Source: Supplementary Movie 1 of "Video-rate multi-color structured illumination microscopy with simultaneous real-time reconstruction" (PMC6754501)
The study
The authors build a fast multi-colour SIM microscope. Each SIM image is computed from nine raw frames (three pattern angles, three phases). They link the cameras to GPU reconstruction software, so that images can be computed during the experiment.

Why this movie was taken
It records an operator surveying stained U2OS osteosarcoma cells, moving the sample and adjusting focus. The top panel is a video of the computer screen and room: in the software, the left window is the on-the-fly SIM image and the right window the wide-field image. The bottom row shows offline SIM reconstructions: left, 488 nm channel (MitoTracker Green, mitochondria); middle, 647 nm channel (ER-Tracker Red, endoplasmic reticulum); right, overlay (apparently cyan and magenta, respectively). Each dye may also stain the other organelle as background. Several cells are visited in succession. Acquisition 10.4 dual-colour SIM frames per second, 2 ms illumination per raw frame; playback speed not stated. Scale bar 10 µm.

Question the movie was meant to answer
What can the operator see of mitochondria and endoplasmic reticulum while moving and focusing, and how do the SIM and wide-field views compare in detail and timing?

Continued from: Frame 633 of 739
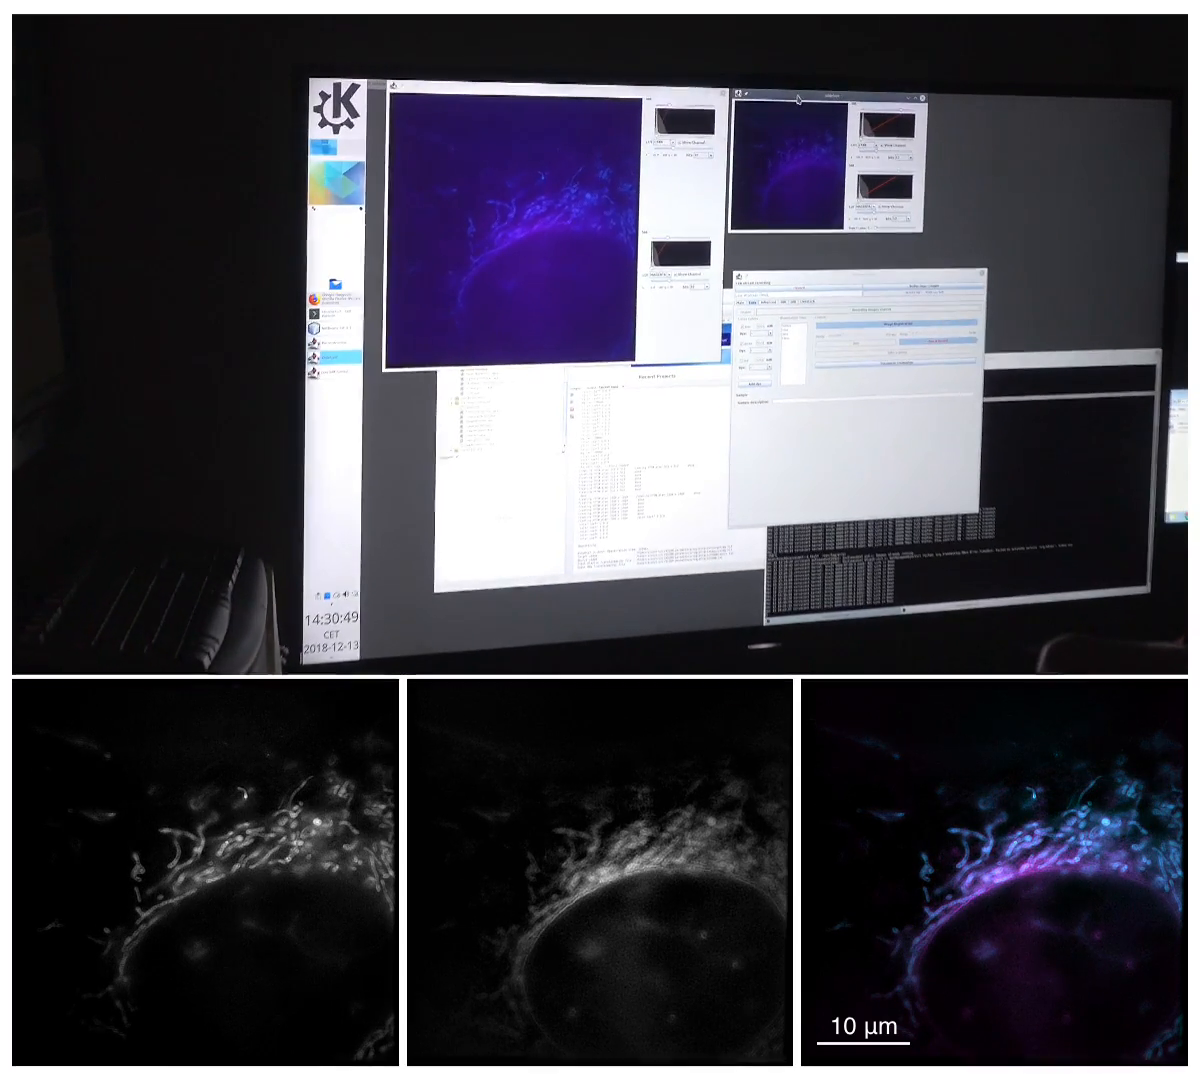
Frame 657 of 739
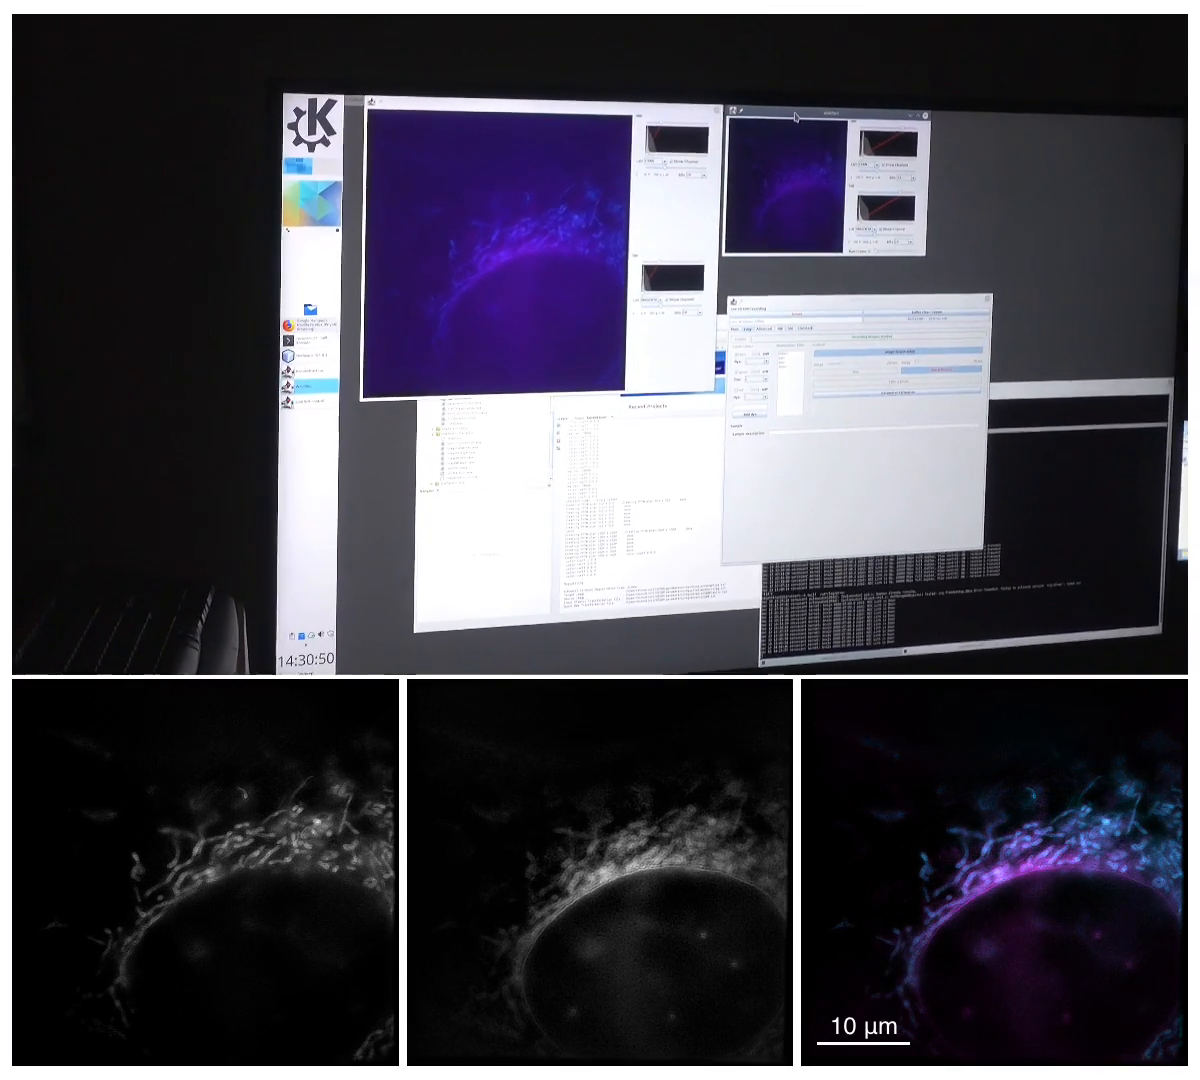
After resting for most of this interval, the focal plane takes one more short step toward the nucleus's middle height, where the envelope stands almost upright. ER-Tracker sharpens the envelope into a fine line while the outline barely changes size, as expected of a steep side wall. In the same step MitoTracker all but loses the branched thread across the nucleus, and the rod cluster becomes a faint glow. ER-Tracker's small intranuclear spots stay compact in place, so they do not share the thread's height; infoldings remain likely, though nucleolar staining is not excluded.

In the cap, MitoTracker falls by about a sixth, at much the same pace during the rest and the step, while ER-Tracker hardly changes, so bleaching is the likelier cause. Several strands also look thinner or more broken after the step, but their layout holds, so sectioning of slanting mitochondria is likelier than fission. The ratio of ER-Tracker to MitoTracker is about three times higher within 1 µm of the envelope than 6–8 µm out. It was similarly graded before the MitoTracker loss, so part of the inner ER band is probably genuine perinuclear ER, although its apparent dominance grows as MitoTracker bleaches. Live SIM keeps the rim and strands distinct; wide-field softens both.

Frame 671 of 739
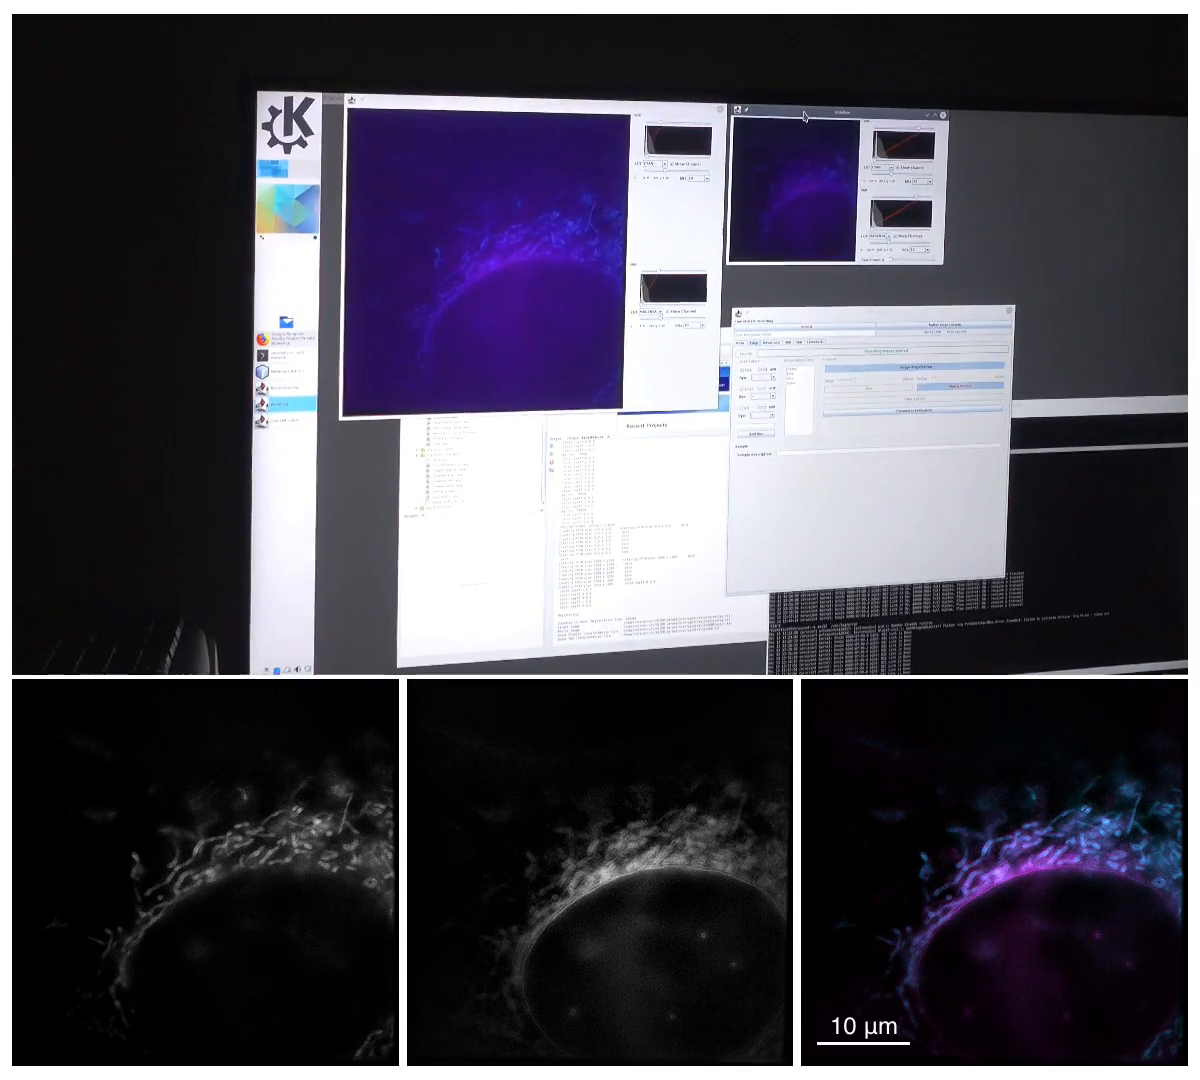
The cell barely changes over this short interval, and the focus has nearly settled at the nucleus's middle height. ER-Tracker keeps the envelope as a fine, smooth line of unchanged size, and its pinpoint intranuclear spots stay compact in the same places. They are therefore stable structures at about this height, which fits infoldings but does not exclude nucleolar staining.

MitoTracker shows the same rods, loops and curved strands in the cap, with no visible division, fusion or transport. The glow left by the rod cluster fades a little more, and the broader ER-Tracker patch over it weakens too, so that patch probably includes out-of-focus signal and gives little support to the envelope groove I suggested. The cap loses a further 8% or so of its MitoTracker signal in half a second without losing its outlines, while ER-Tracker stays level and focus hardly changes, so this is best read as continued bleaching of a dye that has already lost about half its signal here.

Live SIM still separates individual strands outside the envelope, while wide-field shows a soft arc.

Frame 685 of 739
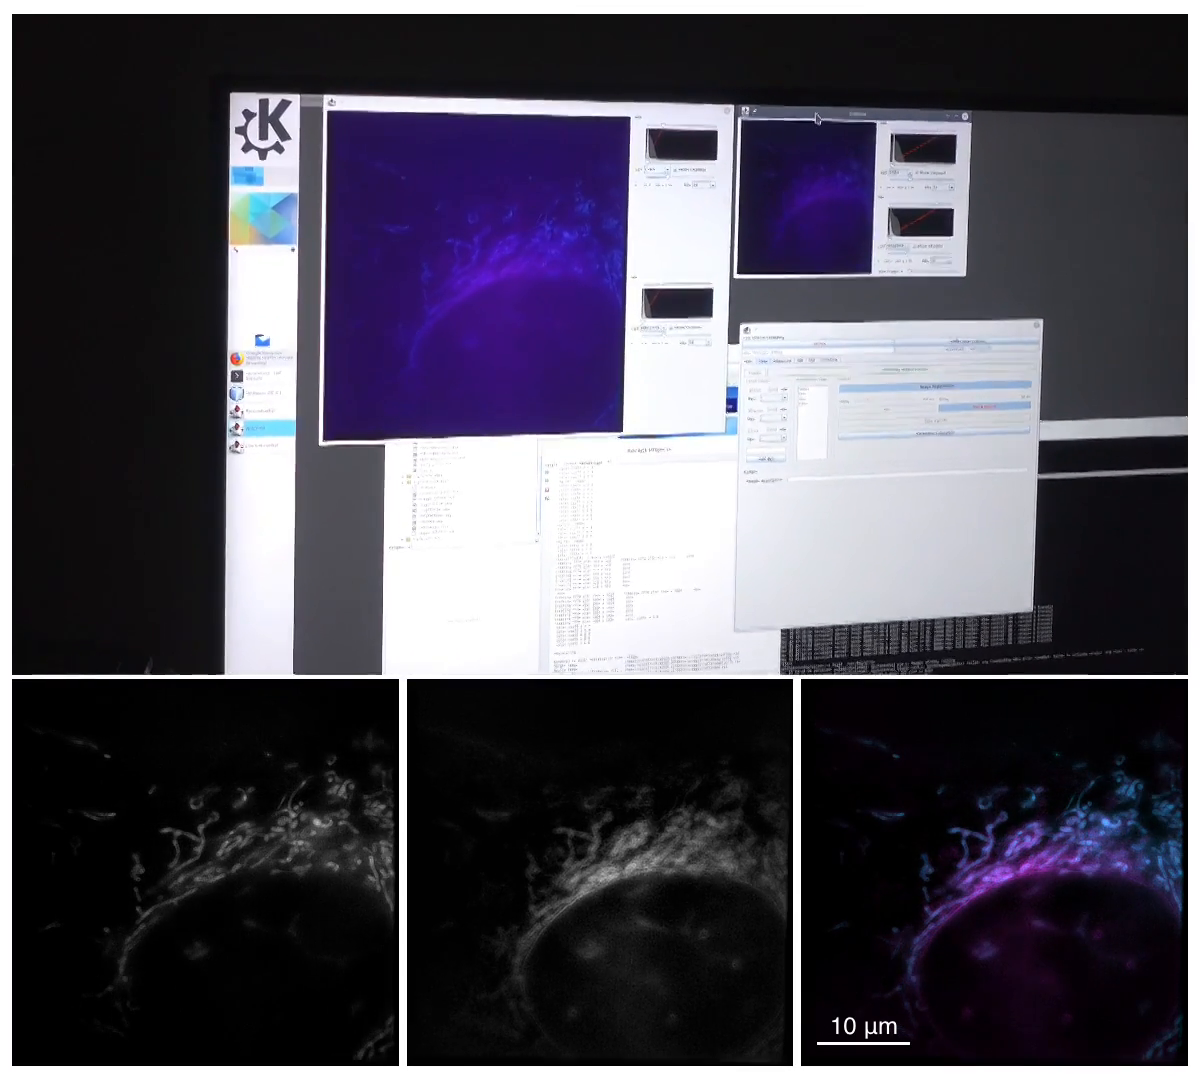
The focus is heading back down, probably toward the coverslip, so the mitochondria across the nuclear face return. The cell first holds nearly still, then most of the change comes in one quick step. MitoTracker brings back the small rod cluster exactly where it faded, with a faint part of the branched thread, while curled mitochondria and isolated threads sharpen in the outlying cytoplasm. The return shows that focus drove their disappearance. It is incomplete, however: against its earlier best view, the thread regains only about 30% of its MitoTracker contrast but about 60% of its ER-Tracker contrast. A slightly different height may account for part of the shortfall in both, but the extra MitoTracker deficit points to bleaching in the meantime.

ER-Tracker's fine envelope line softens into a broader edge, as expected where the nuclear wall curves inward, and the pinpoint spots swell and blur, supporting their different height. Its patch over the rod cluster brightens along with MitoTracker, pointing to ER-Tracker bound to those mitochondria or ER alongside them; bleed-through of MitoTracker light should have weakened in step with it. Near the envelope ER-Tracker dominates, now as streaks with dark gaps, probably packed perinuclear ER. Live SIM shows the returning outer strands; wide-field shows a dim arc.

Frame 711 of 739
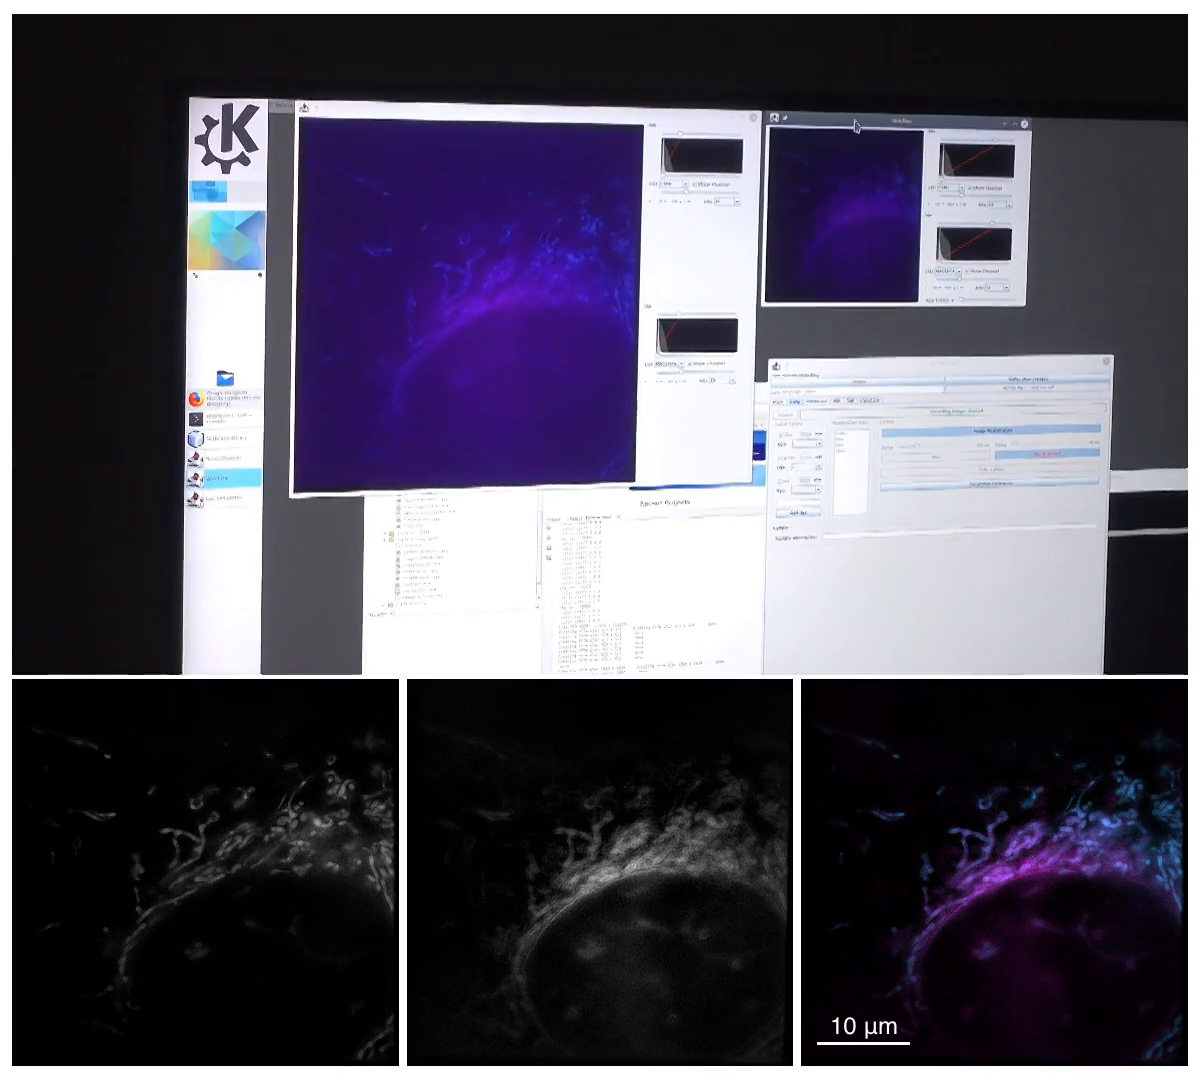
The cell holds essentially still, so the downward refocus has stopped at an intermediate height. The mitochondrial rods, loops and curved strands keep their places and connections in both the cap and the outlying cytoplasm, with no visible fission, fusion or transport. This stillness is expected over such a short interval and does not tell us whether the mitochondria are being actively moved. What does change is the dye: the cap loses about another sixth of its MitoTracker signal in under a second while ER-Tracker stays level, so bleaching continues with the focus at rest.

ER-Tracker's envelope edge regains a slightly finer line and the nuclear interior looks a little cleaner, probably because focus settled after the quick step. The rod cluster and the faint branched thread remain visible beneath that outline, in ER-Tracker as well as MitoTracker. Seeing both with the rim fits mitochondria close against the lower nuclear surface, perhaps in a shallow groove, but ER running alongside them cannot be separated from ER-Tracker bound to the mitochondria. The perinuclear ER band also keeps its streaked pattern. Live SIM still separates the outer strands, while wide-field shows a soft arc.

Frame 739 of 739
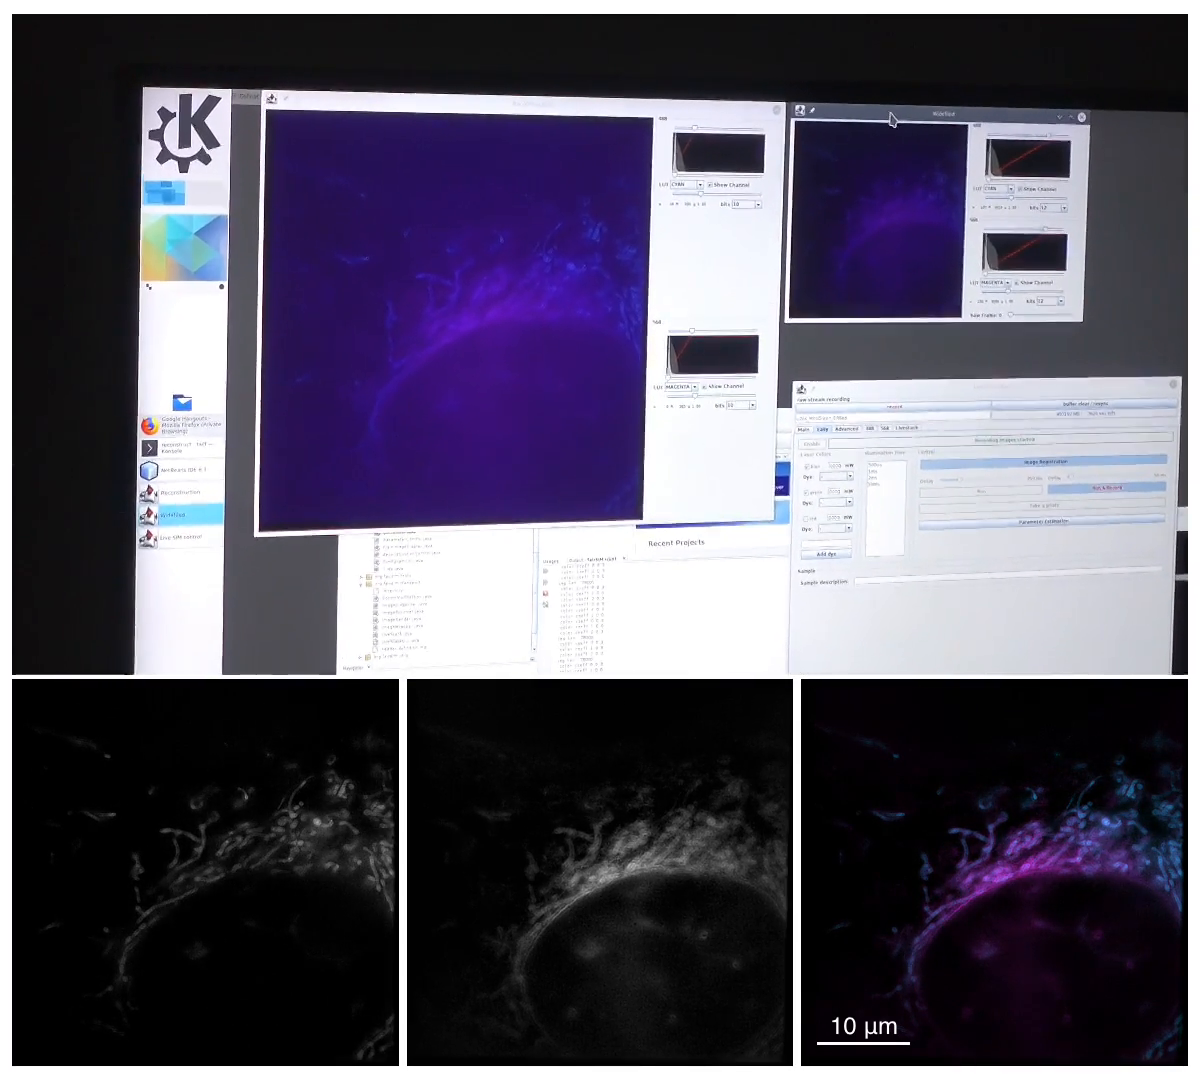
The focus takes one small step up toward mid-nucleus and then rests, still at an intermediate height, so the mitochondria against the nuclear face weaken without disappearing. MitoTracker shows the branched thread fading to a trace while the rod cluster remains faintly visible and outlying threads stay fairly sharp. The cap's rods, loops and curved strands keep their layout, which argues against transport or fission. Both focus and bleaching are at work: outlying threads soften and the spots sharpen in a single step, but the cap loses nearly a fifth of its MitoTracker signal over the whole interval, against about 6% of ER-Tracker.

ER-Tracker's pinpoint intranuclear spots regain some definition as the thread weakens. This repeated exchange shows that spots and thread lie at different heights, though it cannot separate envelope infoldings from nucleolar staining. ER-Tracker keeps more of the thread and rod cluster than MitoTracker does. Bleed-through of MitoTracker light cannot explain that; ER-Tracker bound to slower-fading sites on the mitochondria, nearby ER or a groove could. Live SIM still separates outer strands, while wide-field shows a soft arc.

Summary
In these U2OS cells, mitochondria and ER share the cytoplasm around the nucleus, and the ER is continuous with the nuclear envelope. The survey lasts about 25 s, extrapolated from the room clock (14:30:30 at the start, 14:30:50 in frame 657). Nearly every sudden change comes from the stage or focus; the main slow change is loss of MitoTracker signal.

For the first 2 s the offline image is a held picture. To about 10 s, neighbouring cells show dense ER, two sharp nuclear envelopes, ringed intranuclear spots and faint, looped mitochondrial threads. From about 12 s the survey stays with one cell with brighter mitochondria: first a triangular cluster with two arms, then, from about 17 s, a crowded cap of rods, loops and curved strands on another side of the same very large nucleus. Refocusing then repeatedly exchanges the envelope rim and compact spots for mitochondria lying across the nuclear face, ending at an intermediate height.

MitoTracker bleaches fast. It lost nearly 60% over the looped cluster in 3 s (frames 209–299) and about 73% over the cap in 6 s (frames 549–739), through focus moves in both directions, while ER-Tracker lost about 12–16% in the same places. I saw no clear fission, fusion or transport. Seconds at each cell are too few to conclude that these processes were absent.

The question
The movie answers this largely. While navigating, the operator can find mitochondrial threads, caps and branches, nuclear envelopes and dense ER in the live SIM window. Individual strands separate there but appear as a soft arc or haze in wide-field (frames 299, 565, 657). Fine ER lace, kinked tubules and intranuclear spots are clearest in the offline images. During motion, live SIM stays useful for orientation, but mitochondria acquire false stripes (frame 393) that vanish at rest (frame 449).

On timing, the live SIM window shows each stage move at the same moment as wide-field or trails it by less than about 0.1 s, roughly one SIM frame. The delay of either window behind the specimen itself cannot be measured. The wide-field window is smaller and filmed obliquely, which exaggerates its loss of detail. Mitochondrial strands also show in ER-Tracker. They fade far less than MitoTracker, so they are not simply MitoTracker bleed-through; ER-Tracker bound to mitochondria, or adjacent ER, remains possible and limits organelle assignment.

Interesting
First, ER-Tracker labels rings of about 1–1.5 µm inside one nucleus (frames 159, 299) and pinpoint spots inside another (frames 565, 657). They could be envelope infoldings carrying ER membrane around a cytoplasmic core, or nucleolar staining. The two are not exclusive, since such infoldings often touch nucleoli in other cells [PMC9243388]. The rings are wider than the roughly 0.3 µm double-membrane tubules measured in statin-treated hamster cells in the same review, which argues for caution. Confidence is moderate that they are intranuclear, low on identity. Focal series with lamin, ER-membrane and nucleolar markers would decide.

Second, the last nucleus measures at least 29 by about 22 µm, against about 14 by 23 µm for the indented nucleus (frame 95) and about 20 µm along the longest visible axis of the ringed one, which the field edge cuts. Its section is probably about twice that of the indented nucleus. It may be polyploid, since near-hexaploid U2OS clones made by LAP2β knockdown have enlarged nuclei [PMC3926685], or simply flattened. The size difference is clear, its cause a guess. DNA content, nuclear volume and centrosome counts would test it.

Third, the ratio of ER-Tracker to MitoTracker is about three times higher within 1 µm of this envelope than 6–8 µm away, both before and after the bleaching (frames 551, 739). The band where ER-Tracker seems to take over late in the movie is thus mostly MitoTracker loss laid over a gradient present from the start. The gradient suggests an inner ER-rich zone with mitochondria outside, perhaps gathered near the centrosome, although out-of-focus ER beside the nucleus could contribute. Confidence is moderate for the gradient, low for the cause. Single-dye controls, genetically encoded markers, centrosome labelling and microtubule depolymerisation would test it.

